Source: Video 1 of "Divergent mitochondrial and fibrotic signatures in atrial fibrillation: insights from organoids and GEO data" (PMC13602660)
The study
The authors grow atrial cardiac organoids from human induced pluripotent stem cells, embed them in Matrigel, and expose them for 24 h to one of two stressors used to model atrial fibrillation: fast electrical pacing (FP; 3 Hz, 5 ms biphasic pulses, 10 V) or 1 µM angiotensin II (AngII). Untreated organoids are controls. Contraction, mitochondrial and fibrosis markers are then examined.

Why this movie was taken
It illustrates the contraction analysis. The caption covers control, FP and AngII organoids. The first and last frames show one panel with apparently the same organoid and no labels, so the condition at any moment is unsure. Live transmitted-light videos (60 frames per second, 30 s) were turned into pseudo-colour and analysed with MUSCLEMOTION; no fluorescent marker is described. The paper says purple means little displacement and yellow/red high activity, but here the background is yellow and the organoid purple, so colour may instead follow image brightness (unsure). No clock or scale bar is visible in these frames; playback speed is unknown.

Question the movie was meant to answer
How does each organoid move, where and how regularly, and does this differ between conditions?

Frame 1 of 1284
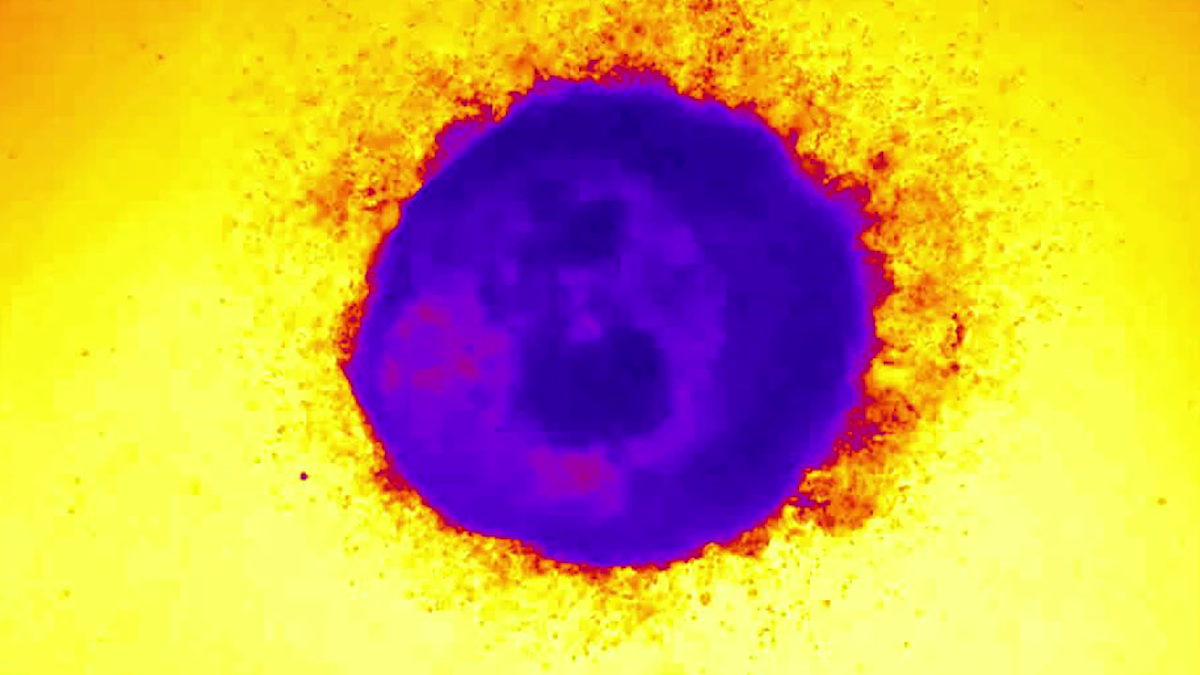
This is an atrial cardiac organoid, a compact, roughly round ball of tissue grown from human pluripotent stem cells and embedded in Matrigel. Its working cells are atrial-like cardiomyocytes, probably alongside stromal cells that lay down matrix. In such tissue, an action potential arises in spontaneously active cells and spreads through gap junctions; calcium enters, triggers more release from the sarcoplasmic reticulum, and sarcomeres shorten until calcium is pumped back. Good coupling makes the whole ball twitch as one, whereas poor coupling or disturbed calcium handling would make motion weak, local or irregular. Fast pacing and angiotensin II are meant to push the tissue that way, through rate overload or hormonal, pro-fibrotic signalling, with mitochondria supplying the ATP for both contraction and relaxation.

The organoid is intact, with a continuous boundary, and its body blocks much of the transmitted light, as thick, dense tissue does. It is not uniform inside: thinner or looser patches near one flank surround denser masses, which could be folded tissue, compact cores or chamber-like spaces. A ragged, granular fringe hugs the edge, perhaps migrating cells, shed cells or matrix. One still cannot show whether it is contracted or relaxed, and the tones probably follow brightness, not displacement.

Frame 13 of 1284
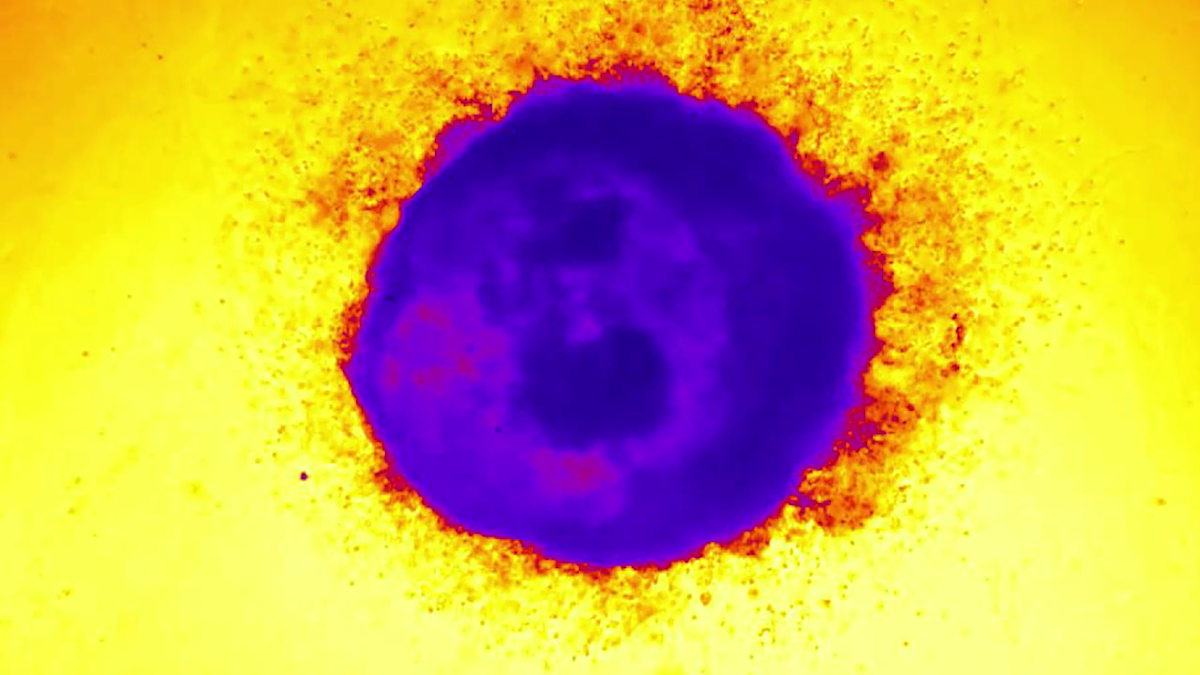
The organoid is twitching over this interval, and by its end the contracting side is already letting go. The thick-fringed flank, opposite the looser patches, draws inward until about frames 7–10 and pulls its granular fringe with it. The margin nearest the upper dense mass is also drawn in early on. The movement is tiny, about 0.3% of the organoid's diameter, so it is easily missed by eye. Probably cardiomyocytes on this flank have fired together, released calcium and shortened their sarcomeres.

By frame 13 part of that flank is nearly back in place while the rest is still drawn in, and the looser flank has begun to move slightly outward. The ball is therefore not shrinking evenly: one side shortens while the opposite side is probably pushed or stretched. Video encoding also settles in the first few frames, so the start of the twitch cannot be timed, but the opposed movements of different margins are not what encoding alone would give. The tissue's tones stay tied to its structures, which fits transmitted light rather than a displacement map.

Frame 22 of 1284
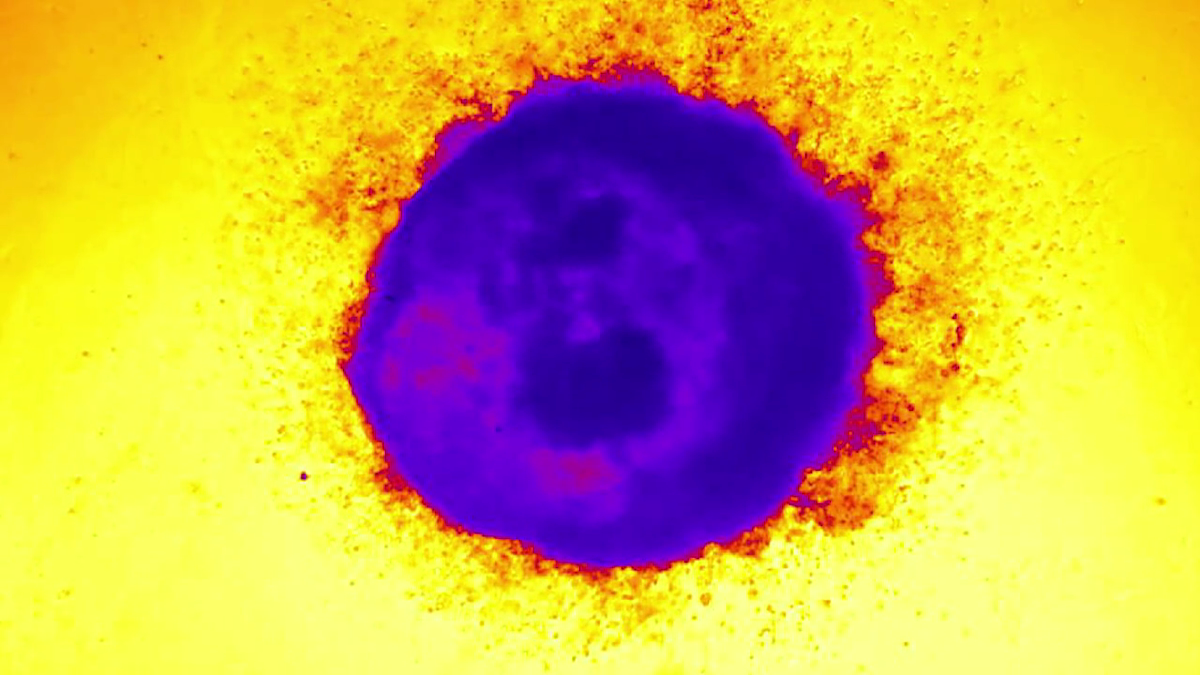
The organoid is relaxing from its twitch. The thick-fringed flank returns to its resting position by about frames 19–22, as expected when cardiomyocytes pump calcium back into the sarcoplasmic reticulum and ATP releases their cross-bridges. The whole inward and outward stroke there takes roughly 20 frames, about a third of a second if playback matches the 60 frames per second recording.

The rest of the ball lags behind. The looser flank stays displaced outward by about 0.1% of the diameter, and the tissue around the upper dense mass is at its darkest near frames 19–22, some ten frames after the flank was most contracted. That delay could be a contraction spreading inward, with the inner tissue thickening as it shortens, or slow passive recoil of soft tissue and Matrigel. Brightness alone cannot separate these. A single twitch followed by relaxation does not show whether the organoid is control or stressed.

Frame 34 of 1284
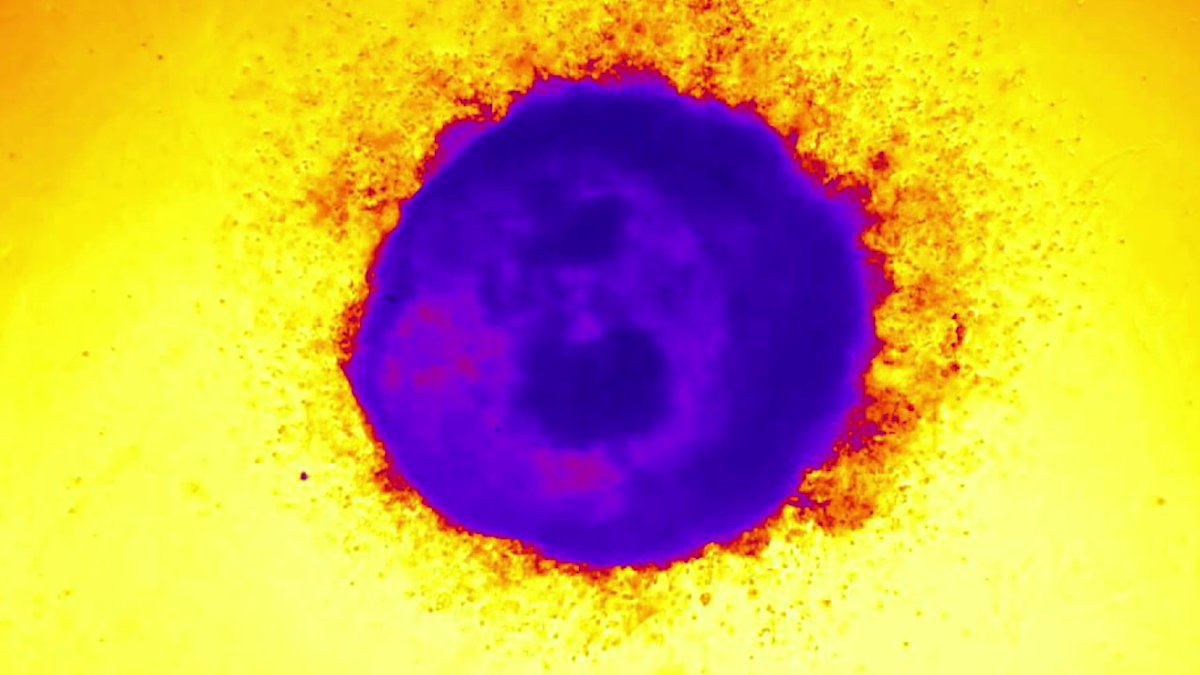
The organoid finishes its recovery and comes to mechanical rest. The looser flank, still bulged outward at the start of this interval, sinks back to its resting position by about frame 34, and the tissue around the upper dense mass regains its lighter tone. The thick-fringed flank has already settled and stays still, so no new twitch begins.

The slow return of the looser side, after the contracting side has relaxed, fits viscoelastic recoil of soft tissue embedded in gel, although late relaxation of cells within that tissue is also possible. Cytosolic calcium is probably low again in most cardiomyocytes while pacemaking cells drift towards threshold. The movie reports only mechanics, so any electrical activity too weak to shorten the tissue would not show here.

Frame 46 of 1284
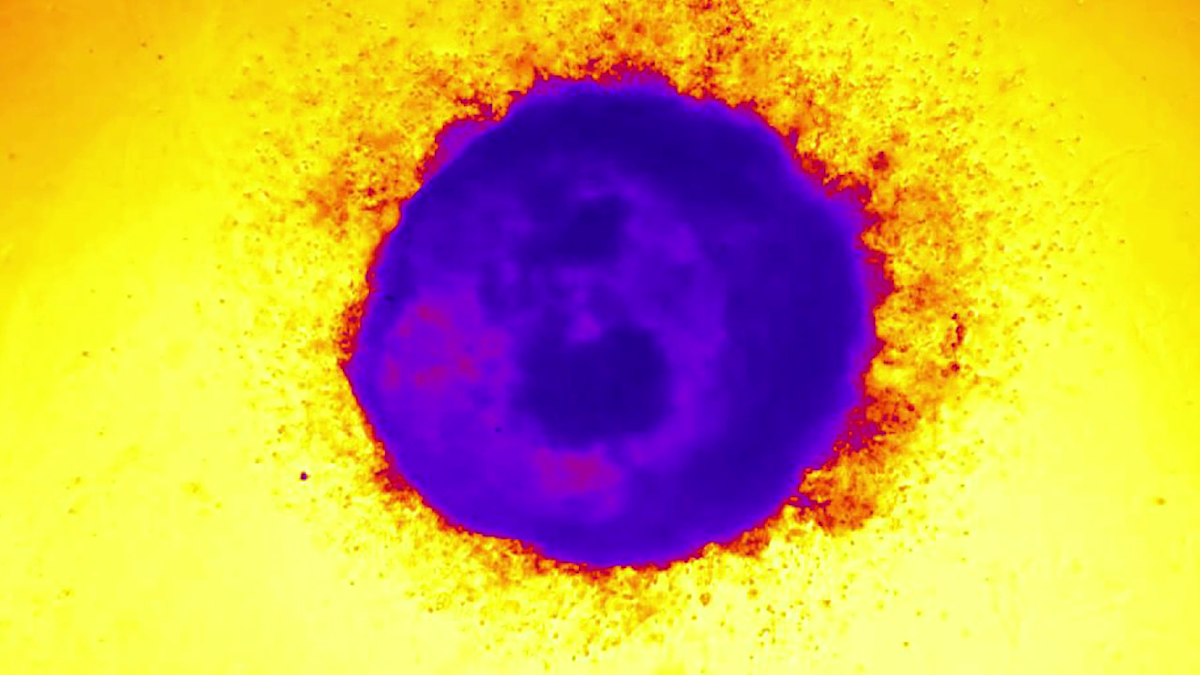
The organoid is in diastole: its margins, the dense inner masses and the light gap between them all hold their positions to within the measuring noise. Twitch and recovery are over, and the cardiomyocytes are probably refilling their calcium stores and keeping their sarcomeres relaxed until the next depolarisation.

The pause since the last peak of contraction has reached about 37 frames, roughly 0.6 s if playback matches recording. The tissue is therefore not following a 3 Hz rhythm, which would have brought nearly two more twitches, although whether pacing was on during filming is unknown. Full return to the resting shape argues against contracture, which failing calcium removal or ATP shortage could cause. None of this identifies the treatment.

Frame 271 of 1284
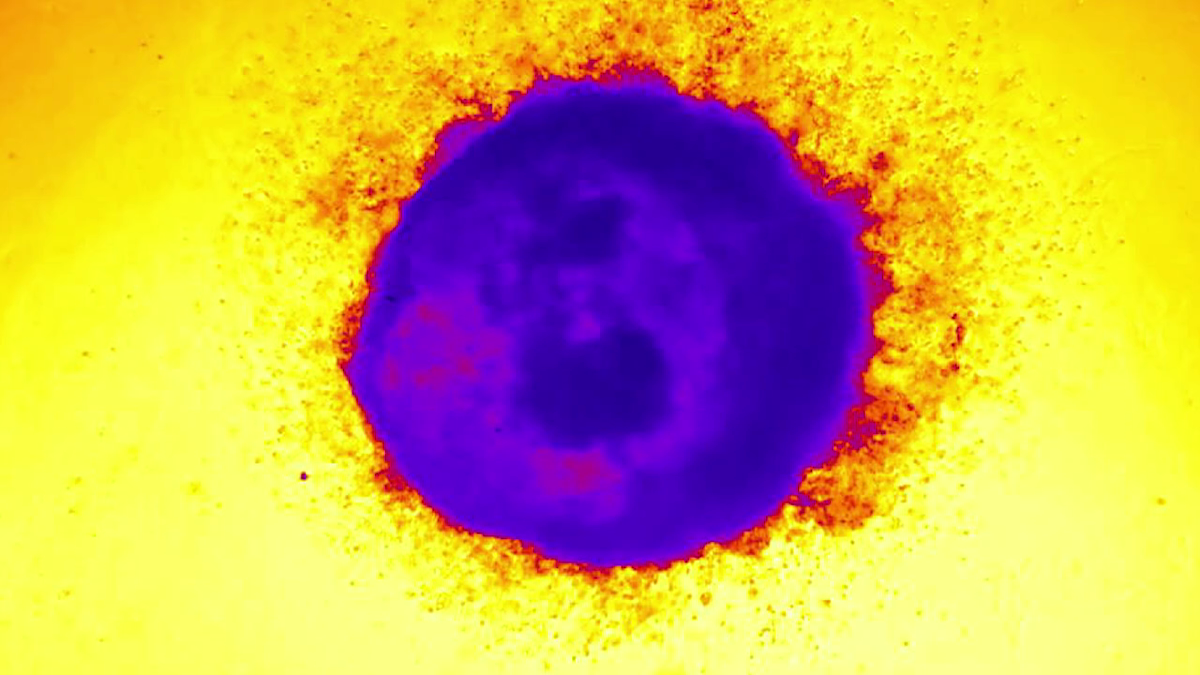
The organoid is beating regularly, and frame 271 catches it close to the peak of a contraction. The thick-fringed flank has twitched about six times since the last note, near frames 53, 97, 141, 184, 226 and 269, or once every 43 to 44 frames. That is about 0.73 s, or 82 beats per minute, if playback matches recording, far slower than 3 Hz. Each twitch pulls this flank inward by about a quarter of a percent of the diameter; the looser flank then swings slightly outward, and the tissue around the upper dense mass darkens several frames later.

A second, weaker twitch draws in the margin nearest the upper dense mass, and it keeps its own time. It nearly coincides with the main twitch near frame 54, then follows it by about 6, 8, 13 and 17 frames on successive beats, so its cycle is about 48 frames. A fixed conduction delay would not lengthen steadily like this. Probably two groups of cardiomyocytes are each driven by their own pacemaking cells, with coupling between them too weak to lock the two together.

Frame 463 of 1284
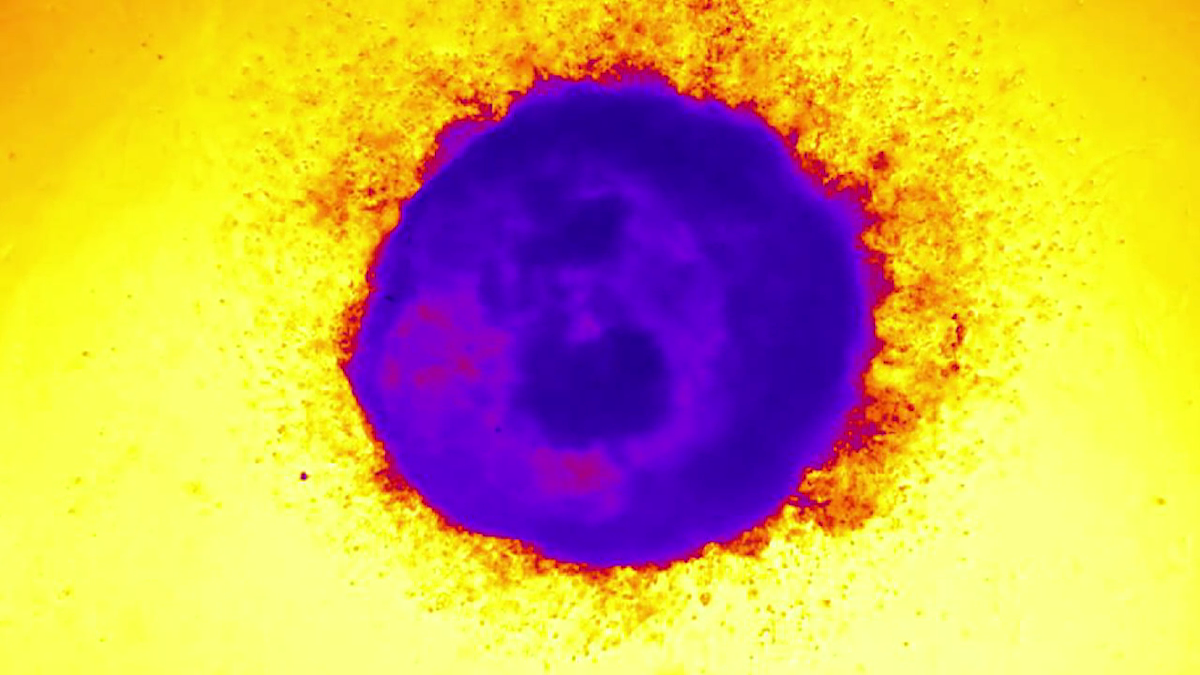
The organoid keeps both rhythms going and is at rest between beats at frame 463. The thick-fringed flank twitches near frames 312, 355, 398 and 440, as evenly as before, and relaxes fully each time. The margin nearest the upper dense mass twitches near frames 292, 340, 385 and 433. Its delay after the preceding main beat has grown to 23, then 28, 30 and 35 frames, so by 433 it comes just ahead of the next main beat.

Neither rhythm is visibly hurried or delayed by the other, even when the second twitch falls between two main beats. In well-coupled heart muscle the faster pacemaker would be expected to capture the slower one, so the action potential probably fails to cross between these regions, or crosses too weakly to excite the other. Sparse gap junctions, non-muscle tissue between them, or a physical fold could each be the barrier; the movie cannot choose. The complete relaxation between beats gives no sign of progressive contracture.

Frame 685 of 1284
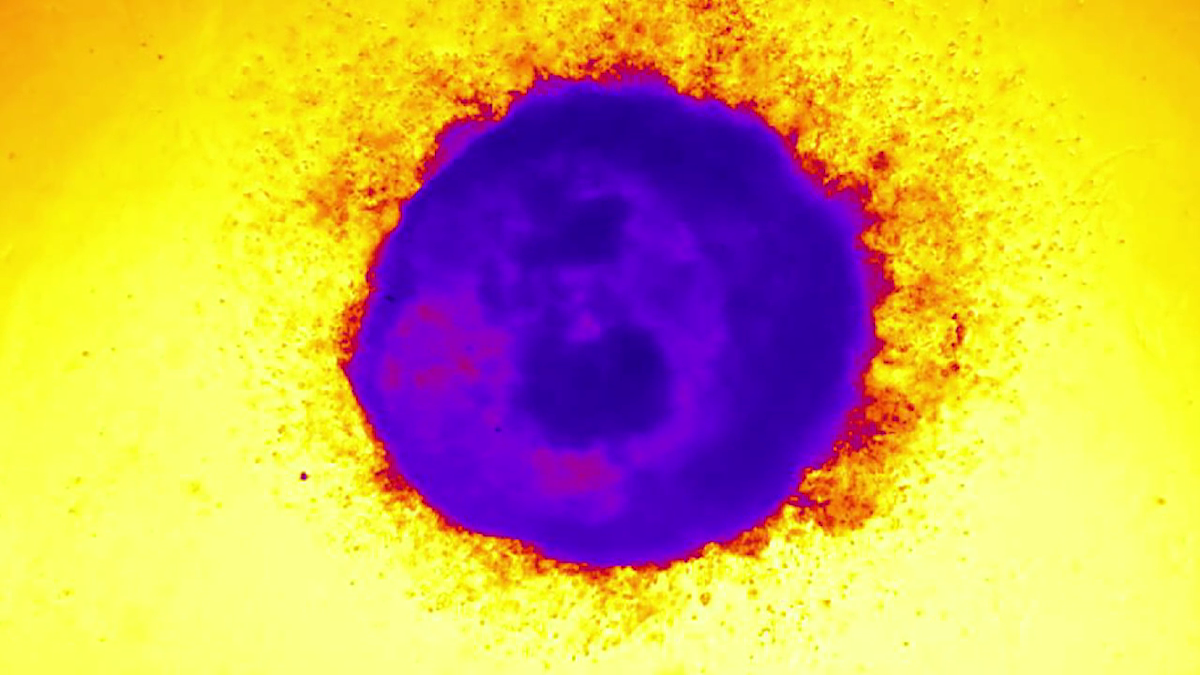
The organoid's two rhythms meet and pass through one another. The twitch of the margin nearest the upper dense mass comes just before the main flank's twitch (about frames 478 and 483), nearly with it (528 and 526), then after it by about 6, 10 and 12 frames (576 and 570, 623 and 613, 669 and 657). Since their near coincidence around frame 54, the main flank has completed eleven cycles and the other margin ten.

The meeting is a natural test of coupling. Two regions joined by enough gap junctions would be expected to lock once one fired just ahead of the other, but here neither changes its pace and they slide apart again. This strengthens the idea of two separately paced muscle regions within one organoid. Each is itself steady: main beats stay about 44 frames apart. By frame 685 the thick-fringed flank has relaxed fully, and its inward position during each beat remains a fraction of a percent of the diameter. Whether such dissociation comes from fast pacing, angiotensin II or ordinary variation in organoid structure remains unknown.

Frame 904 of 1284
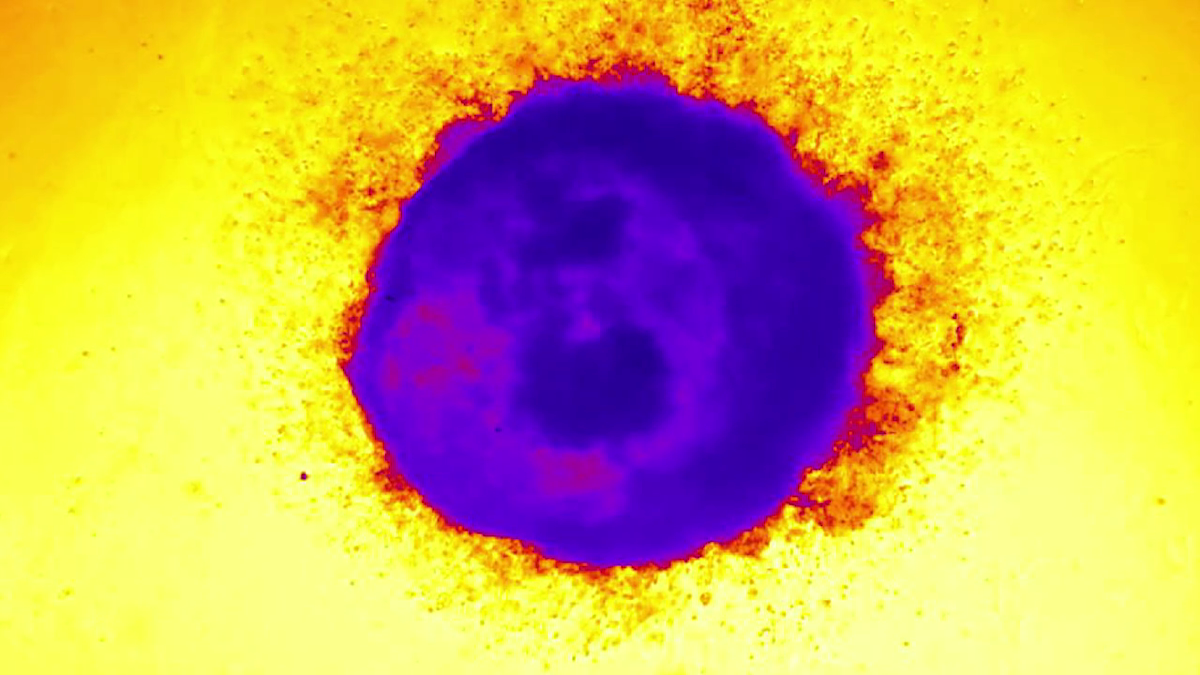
The organoid goes on beating in two places at two rates. The thick-fringed flank twitches near frames 700, 746, 790, 834 and 877, and the margin nearest the upper dense mass near 717, 765, 813 and 861. The second twitch again falls progressively later after the main one, by about 17, 19, 23 and 27 frames, which is the same slow slip seen before the rhythms last met. By frame 904 the main flank is back at rest.

The regions still pull on each other mechanically. During the main twitch the looser flank is pushed outward, and during the second twitch the thick-fringed flank moves slightly outward instead of in. Stretch passed through shared tissue can therefore be seen where an electrical link that would lock the beats cannot. In cardiac tissue, stretch can itself alter excitability, but here it is evidently too weak to bring the beats into step. Full relaxation after each twitch again means that calcium removal and cross-bridge release keep up at this rate.

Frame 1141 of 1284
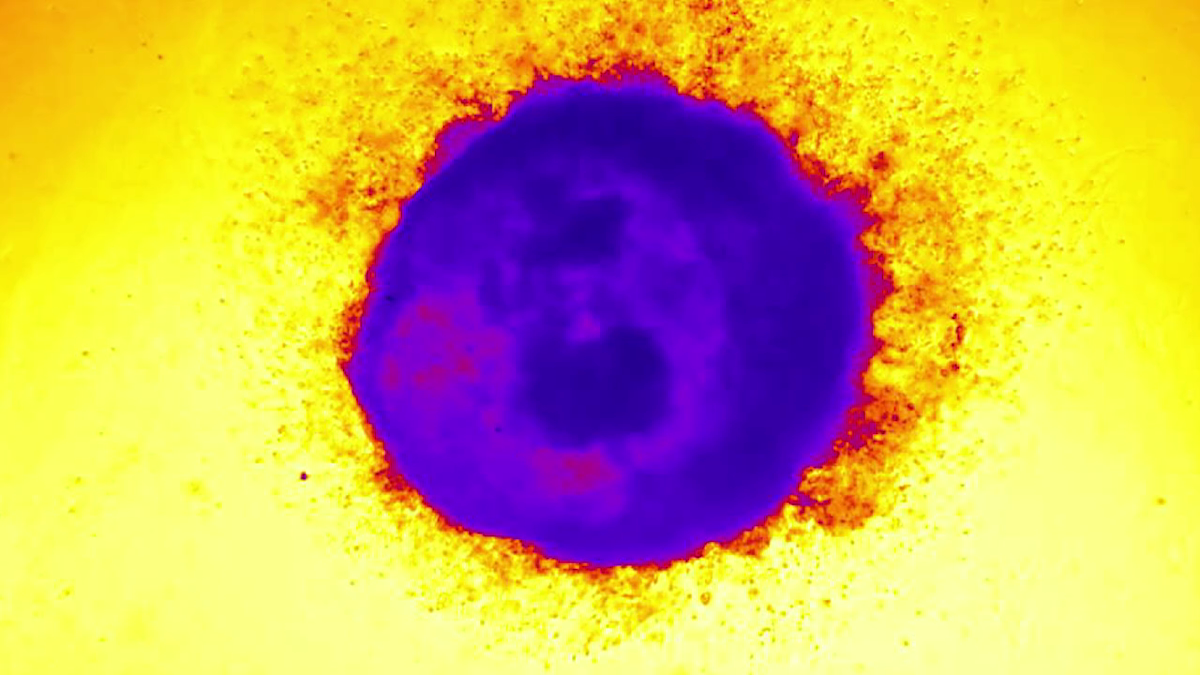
Frame 1141 shows the organoid at the peak of a twitch, with its thick-fringed flank drawn in by about 0.2% of the diameter. This is the sixth main beat of the interval, after those near frames 921, 965, 1010, 1054 and 1098. The margin nearest the upper dense mass twitches near 909, 957, 1008, 1056 and 1103. It leads the nearest main beat by about 12, 8 and 2 frames, then trails by about 2 and 5, so the two rhythms have met and passed a second time. Again eleven main cycles and ten of the other separate the two meetings.

This is a mild, orderly form of disorder. Fibrillating atrium breaks into many shifting, irregular wavelets, whereas here two regions each keep a regular beat and merely fail to agree. It therefore looks more like two competing or isolated pacemakers than fibrillation. The repeated slip after the second meeting makes incidental drift of one rhythm a poor explanation. The cause of the electrical separation, and the treatment, are not shown.

